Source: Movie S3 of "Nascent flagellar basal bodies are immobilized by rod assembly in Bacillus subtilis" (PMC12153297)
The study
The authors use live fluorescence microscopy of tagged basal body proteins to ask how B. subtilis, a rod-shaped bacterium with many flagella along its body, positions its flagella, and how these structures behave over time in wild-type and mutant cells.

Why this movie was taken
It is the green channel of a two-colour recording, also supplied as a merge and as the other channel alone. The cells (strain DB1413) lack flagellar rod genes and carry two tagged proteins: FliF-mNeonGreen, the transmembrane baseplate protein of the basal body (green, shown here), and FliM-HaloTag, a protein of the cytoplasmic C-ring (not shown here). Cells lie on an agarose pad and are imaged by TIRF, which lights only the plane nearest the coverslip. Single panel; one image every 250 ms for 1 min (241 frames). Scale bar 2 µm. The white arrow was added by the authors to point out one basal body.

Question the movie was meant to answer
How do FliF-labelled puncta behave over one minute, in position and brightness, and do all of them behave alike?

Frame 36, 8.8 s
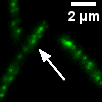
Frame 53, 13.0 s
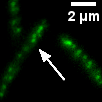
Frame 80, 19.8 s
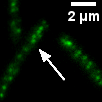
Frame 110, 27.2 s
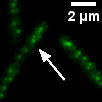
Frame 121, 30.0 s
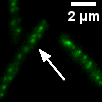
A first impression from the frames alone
The size of the centre shift predicts where a visiting base must sit, and that is barely hidden by the resolution limit. The notes measured a signal change of about a quarter to a third of the total and a centre shift of 0.07-0.09 µm. If a second spot caused both, simple weighted averaging puts it roughly 0.25-0.3 µm from the resident, across the cell. A spot at that distance should visibly elongate the punctum, yet at 8.8-13.0 s and 24.0 s it looks nearly as compact as its neighbours. So the visitor model is testable and slightly strained. The rival model, one base sliding toward the cell flank, is also strained: on a curved cell that move should take it away from the coverslip and dim it in TIRF, but it brightened.

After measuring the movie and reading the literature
One flagellar base slid; no hidden second spot
In one cell, a flagellar base thought to have been joined by a hidden second base is better described as a single base that slid roughly 0.1 µm across the cell and about a minute later slid back; why its brightness changed is only partly explained.

Two things should be said first. This is one punctum in one cell; no independent movie could test it. And my brightness explanation is weaker than the motion itself: during the long middle phase the punctum does not brighten or dim with distance from the midline as TIRF height would predict.

The first reader asked whether a rise in brightness and a shift of one marked flagellar base could come from a second base arriving 0.25-0.3 µm away, and noted that such a pair should look elongated. The base does shift across the cell, by about 0.07 µm at first and up to 0.12 µm later in green, and returns near the end. Of 13 control puncta in both colours, 12 stayed far steadier.

The predicted visitor is not there. Later minus early images show light gained beside light lost, in both colours, and the reverse at the end. A visitor joining a resident should only add light. When I added an artificial visitor of the proposed strength and distance, the green spot widened to 2.0-2.6 pixels across the cell; the real one stayed at 1.36-1.58 in all 17 windows. FliM stayed narrow in 15 of 17, widening only in the dim last seconds. A moving spot fitted better than a constant resident plus visitor in 28 of 28 windows, though it has more free parameters.

So one moving base, carrying FliF and FliM, is the best account, about 85% likely. Both colours follow the same track (r = 0.93) through intermediate positions. Exchange between two sites 0.1 µm apart is harder to exclude, and three of 28 windows fit it as well.

The reader objected that sliding to the flank should dim the spot. The direction was reversed: it started right of the midline, moved towards it, and brightened; on return it dimmed. Those two steps agree with TIRF in both colours. Yet the spot ended dimmer than it began, so focus, uneven bleaching or another cause may contribute.

One puzzle remains. The first move is about half as large in green as in FliM. Synthetic single spots were recovered correctly, so simple fit bias does not explain it, but the early green spot is not widened as a left-behind FliF part would predict. I leave it open.

The paper already reports that such puncta occasionally move together and arrows this one as moving. Figs 1-5 and S1 do not plot its track. The result is an ordinary, reported mobile base; the addition is a check that a hidden visitor is not needed.

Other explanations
(a) Resident plus visitor at 0.25-0.3 µm: ~0.03. For: weighted-average arithmetic is right, injection shifts the centre by ~0.5-1.0 px in green. Against: loss at old site, width, 0 of 28 windows favour it over a moving spot.
(b) Two sites ~0.1 µm apart exchanging amplitude: ~0.08. For: at 0.10 µm an added emitter widens green only to 1.57-1.60 px, barely detectable, and 3 of 28 windows fit as well or slightly better. Against: intermediate positions; FliM frames 23-28 residual 8457 against 1202. A minor added emitter at 0.10 µm also shifts the green centre by only ~0.3-0.4 px.
(c) Drift, focus or registration artefact making the motion: ~0.03. For: 1 px steps, focus-like dimming of many spots in frames 36-53, and slightly different x-drift in the two channels. Against: 12 of 13 controls steady.
(d) A stationary FliF part plus a mobile FliF-FliM body, explaining the smaller green shift: ~0.08. For: fit bias, my earlier explanation, is not supported: synthetic single spots were recovered within ~0.05 px in green and ~0.13 px in FliM (same-model test). Against: early green width is not larger (1.39±0.03 px in frames 1-8).
(e) Brightness from focus, uneven bleaching or subunit change rather than height: not excluded. The source FRAP (Fig. 2) shows no recovery of targeted wild-type FliM-GFP, which weakens exchange for FliM but does not test this rodless strain.

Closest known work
PMC12153297 (source; opened by passages and figures): nearest. Same event, described as a moving basal body with FliF and FliM together. Left as new: only the measured track and return and the exclusion of a visitor at 0.25-0.3 µm, for 1 punctum.
PMC11208587 (opened by passages): elongasomes move round the B. subtilis circumference and TIRF lights only part of it; same geometry, different and directed machine (41 nm/s).
PMC4627819 (abstract only): mobile BacE and relatively static BacF in B. subtilis; different proteins.
PMC11236974 (abstract only): FlhF anchoring developing polar flagella; different question.
PMC13584718 (abstract only): cites membrane mobility of nascent B. subtilis flagellar structures as known.

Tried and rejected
Two-emitter and resident-plus-visitor models. Neighbour fit bias as cause of the half-size green shift: tested, not supported. Brightness as a simple function of distance from midline: fails within the dwell. Faint spot at ~(31,48), fading before frame 20, as a source of added light: no track joining it, no clear FliM counterpart in the difference image. Directed MreB-like motion: ~30 nm/s out, ~80 nm/s back from a check tracks; one event cannot decide. Movie S6: brightest-pixel tracker often locked onto a static neighbour; the mobile punctum settles near x 84.7, y 19.9 from frame ~169. S1 and S5 only viewed.

